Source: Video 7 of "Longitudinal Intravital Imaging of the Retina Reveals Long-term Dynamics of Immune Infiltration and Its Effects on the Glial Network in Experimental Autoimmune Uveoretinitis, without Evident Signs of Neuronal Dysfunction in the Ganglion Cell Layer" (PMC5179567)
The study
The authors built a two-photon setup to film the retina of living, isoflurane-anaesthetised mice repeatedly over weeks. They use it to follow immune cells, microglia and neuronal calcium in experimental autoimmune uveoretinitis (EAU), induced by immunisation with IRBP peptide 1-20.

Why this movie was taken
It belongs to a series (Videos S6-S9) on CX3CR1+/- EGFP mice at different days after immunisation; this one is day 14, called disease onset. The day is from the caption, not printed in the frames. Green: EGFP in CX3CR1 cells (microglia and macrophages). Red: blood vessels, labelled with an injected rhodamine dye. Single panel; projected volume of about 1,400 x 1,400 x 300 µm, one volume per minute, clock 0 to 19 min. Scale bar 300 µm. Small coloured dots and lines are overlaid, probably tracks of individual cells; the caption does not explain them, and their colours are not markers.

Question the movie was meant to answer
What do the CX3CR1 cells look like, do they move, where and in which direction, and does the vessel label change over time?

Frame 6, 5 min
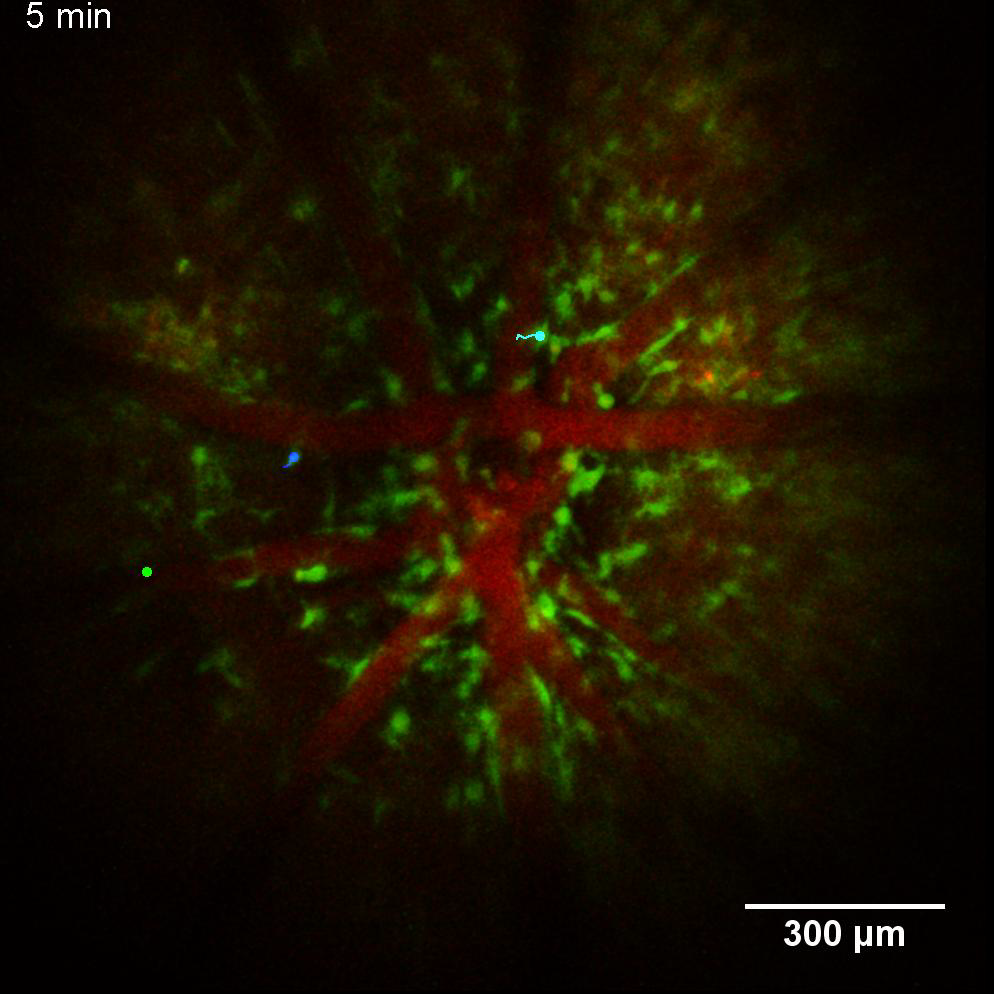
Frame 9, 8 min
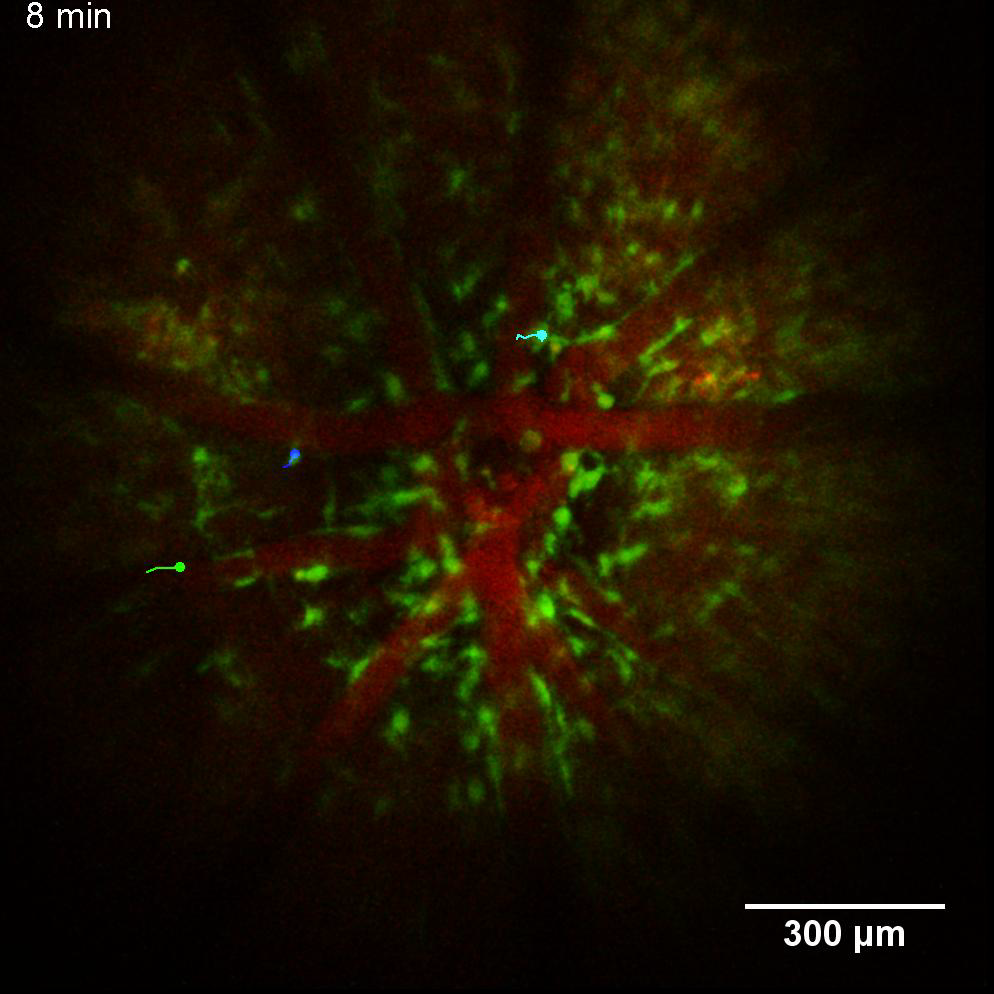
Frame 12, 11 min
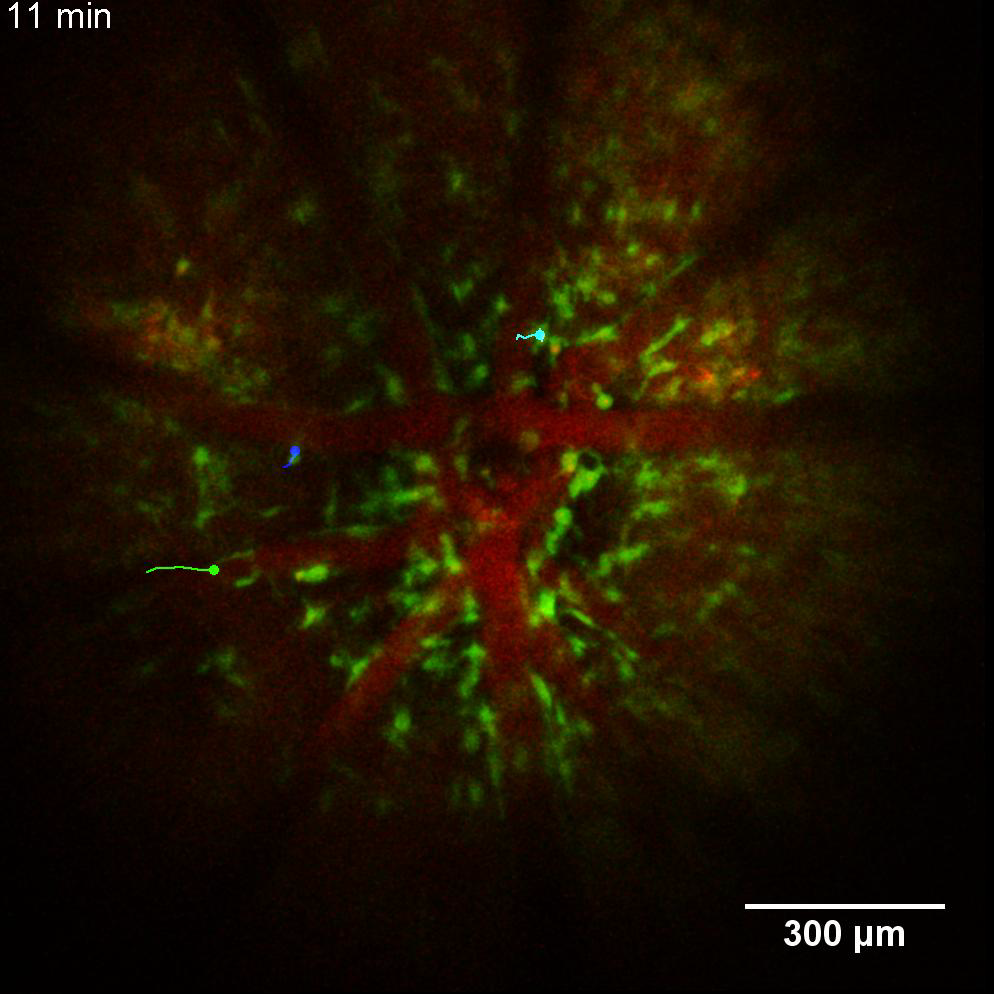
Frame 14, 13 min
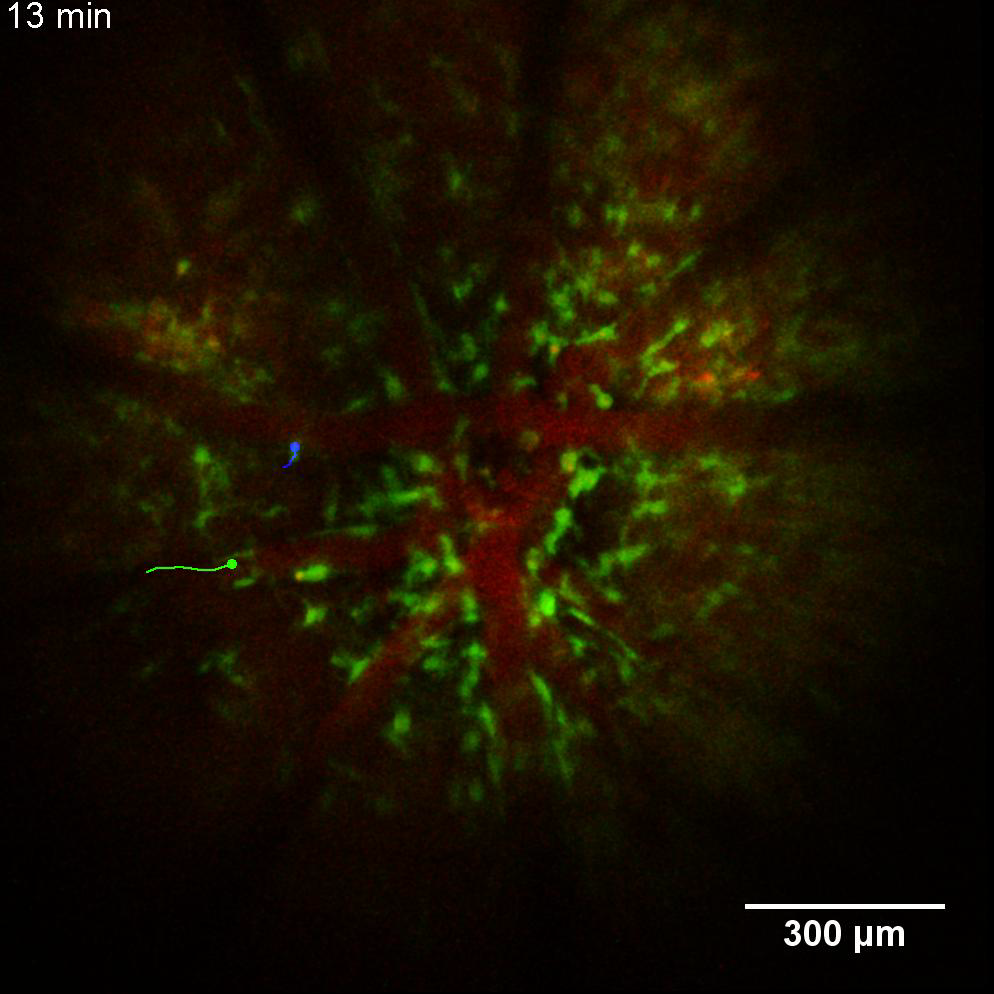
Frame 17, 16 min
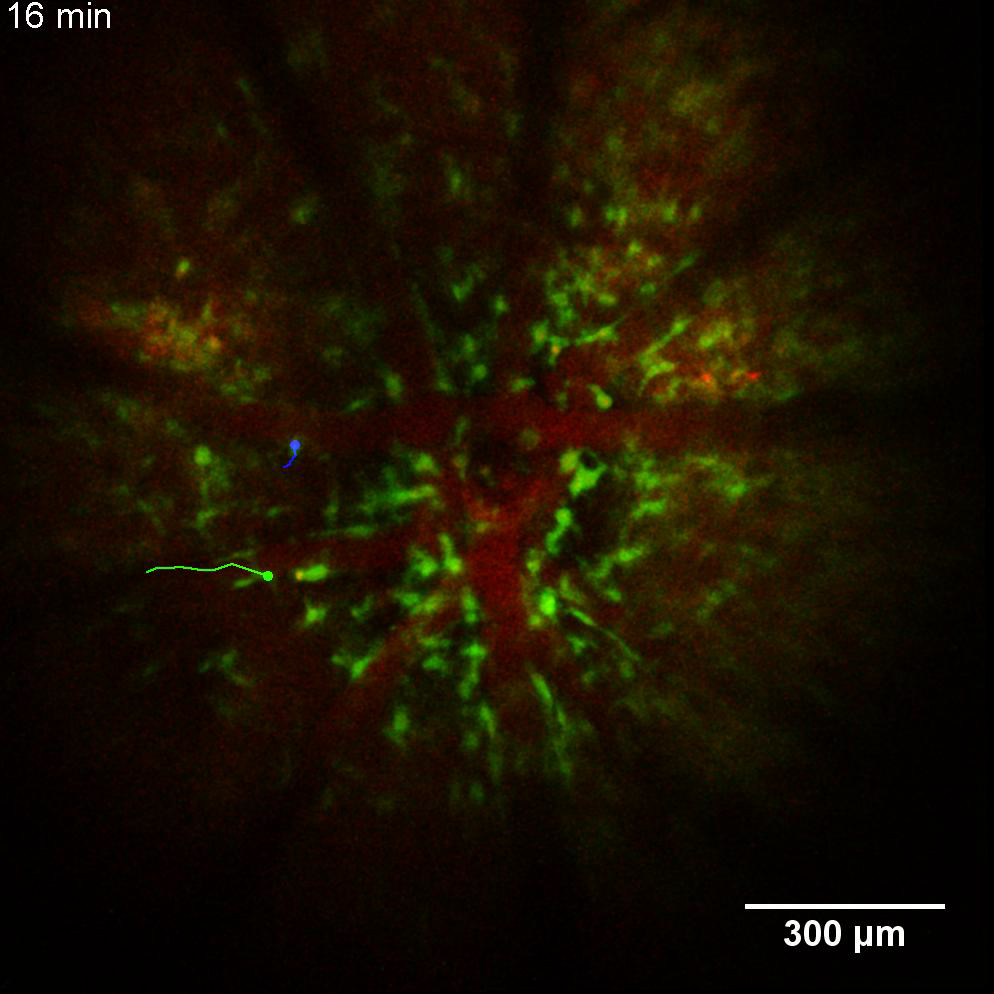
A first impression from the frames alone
Rhodamine streak and spots that hold their signal while every large vessel clears. Seen: a short, streak-like rhodamine signal and adjacent mixed rhodamine/EGFP spots are inconspicuous at 0 min. They stand out from about 3 min and remain at 19 min, when the large vessels have lost about 65% of their rhodamine. The notes describe two other spots but not this group. Known: a perfused capillary should clear with the rest of the circulation. Inference: the streak could be a stalled or leukocyte-plugged capillary segment trapping dye, dye held in a perivascular sleeve, or dye taken up by elongated perivascular phagocytes. A stalled segment would be a local perfusion defect at disease onset, with no need for diffuse leakage. By eye I cannot separate an absolute gain from retention as the surroundings darken.

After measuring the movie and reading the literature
Red spots outlast the clearing blood dye
In an inflamed mouse retina, a small red group keeps its signal while the red dye in the big vessels drops by about two thirds; it is already there in the first frame and is cell-sized rather than capillary-shaped, but whether it is dye held in cells or a fixed glow cannot be told from this movie.

As vessel dye washes out of this retina, a small red and orange group between two large vessels does not wash out with it. The broad vessel loses 68% of its red; the group's main spot, tracked at its peak, goes from 216 to 202 and the streak's tip from 147 to 117. So retention is real in both objects. Emergence from 3 minutes is not: the group is bright in frame 1 and becomes conspicuous as its surroundings darken. Nor is it alone: of 30 red spots visible late, after dropping two at drawn tracks, 22 keep at least 80% of their raw red.

What holds the signal is untested. No frame precedes dye injection, and there is no second dye, depth stack or line scan. A stalled capillary was the most interesting proposal. At day 7 three of three measured capillary segments fade with the vessels, so a retaining segment would be unusual. But the objects are about 14 x 11 and 18 x 10 µm against about 6 µm for capillaries, one is a spot, and no continuous tube is seen. I put a stall near 5%.

Dye held in or beside cells is my best guess, at about 45%. The group abuts EGFP cells, the dye is small, and the authors report leaky vessels. Two EGFP cells here gain red. At day 21, 61 of 133 EGFP cells gain red both in contrast and raw, and at day 28, 31 of 176. The same test speaks against a general claim here: 7 of 141, no better than day 7 with 7 of 86. The two objects themselves do not gain, and the tip is EGFP-negative.

Fixed autofluorescence or a deep lesion, at about 30%, is the chief rival. The group sits in a hazy wedge resembling the retinol wedges of Fig. 2, and a healthy mouse in Fig. S2A shows orange patches, though the healthy mouse of Fig. 3A does not.

The day is doubtful. By eye, the movie matches the Fig. 3B panel labelled d11, pre-onset, not d14. The orange group is printed there without comment.

The nearest paper opened shows sulforhodamine B outlasting vessels in rat brain astrocytes; what remains new is the inflamed retina and, in two other movies, the gain in EGFP cells. Overall: real retention, probably an ordinary cause, identity unproven. A frame before injection would decide between dye and pigment.

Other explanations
1. Fixed orange autofluorescence or a deep (RPE/choroid) lesion, not dye: about 30%. For: the group lies in a hazy wedge between vessels that end as dark shadows, like the retinol wedges of Fig. 2; A is nearly constant; orange patches with spots appear in the HEALTHY mouse of Fig. S2A, d14. Against: B is red without green contrast while haze is mixed; the healthy mouse of Fig. 3A shows no such haze. Those healthy mice have red-labelled vessels too, so S2A does not separate pigment from dye. Decisive test (frame before injection) absent.

2. Dye in a perivascular sleeve or tissue pocket: about 12%. For: near large vessels. Against: compact, no line along a wall. Needs depth data, absent.

3. Stalled or leukocyte-plugged capillary: about 5%. For: constant red, little green; at day 7, 3 of 3 measured capillary segments lose contrast with the vessels (37 to 22, 39 to 21, 32 to 22), so retention would be unusual. Against: 2 of 2 objects are wider than the capillary IQR, and A is a spot; no continuous tube; no clear capillary net visible in this movie. Red-cell flow cannot be tested at one volume per minute.

4. Display, drift or bleed-through: below 3%. Remaining about 5%: something else, such as a moving cell passing with dye.

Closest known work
Nearest: PMC3324425 (opened): intravenous sulforhodamine B in rat brain; vessels only at 10 min, vessels plus cells at 40 min, only cells at 90 min. Same: cells outlast clearing vessel dye. Differs: intact brain, astrocytes, sulforhodamine B. Left as new: retention in inflamed retina, and in other movies red gain in EGFP+ cells over 20 min.

PMC8979956 (opened): IRBP-induced EAU, dextran tracers in living retina; partial obstruction and leakage at 3 weeks, leakage hard to detect before 2 weeks. Differs: occlusion scored as vessel WITHOUT dye; no uptake by CX3CR1 cells in the passages read.

PMC5328990 (opened): sulforhodamine 101 is not astrocyte-specific; intravenous dye labels astrocytes and oligodendrocytes. No retina or macrophage passage returned.

PMC12541322 (opened): two-photon of retinal microglia in diabetic mice; no sulforhodamine passage returned.

PMC8425862 (abstract opening only): CX3CR1-GFP cells internalise an intravenous nanoprobe after stroke.

PMC8962364 (abstract opening only): brain capillary stalling with leukocytes; not retina.

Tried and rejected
Onset at 3 min: rejected, bright in frame 1. Streak-specific rise at 8-11 min: rejected, shared by haze. Widespread uptake in this movie: not supported (7 of 141 cells with both contrast and raw gain); my first version leaned on medians and was narrowed. The first shift control used one random draw; a check used 50. Fixed-box traces replaced by peak tracking. Shape correlation uninformative: control patches rise too. Ridge-strength comparison indecisive: haze and cells also give ridges, 95th percentile 0.67 at day 7 and 0.48 here. Two late red spots rejected as drawn tracks. Caveat: compressed colour video can couple red to green contrast, and day-21 haze rises, so part of that gain may be optical.

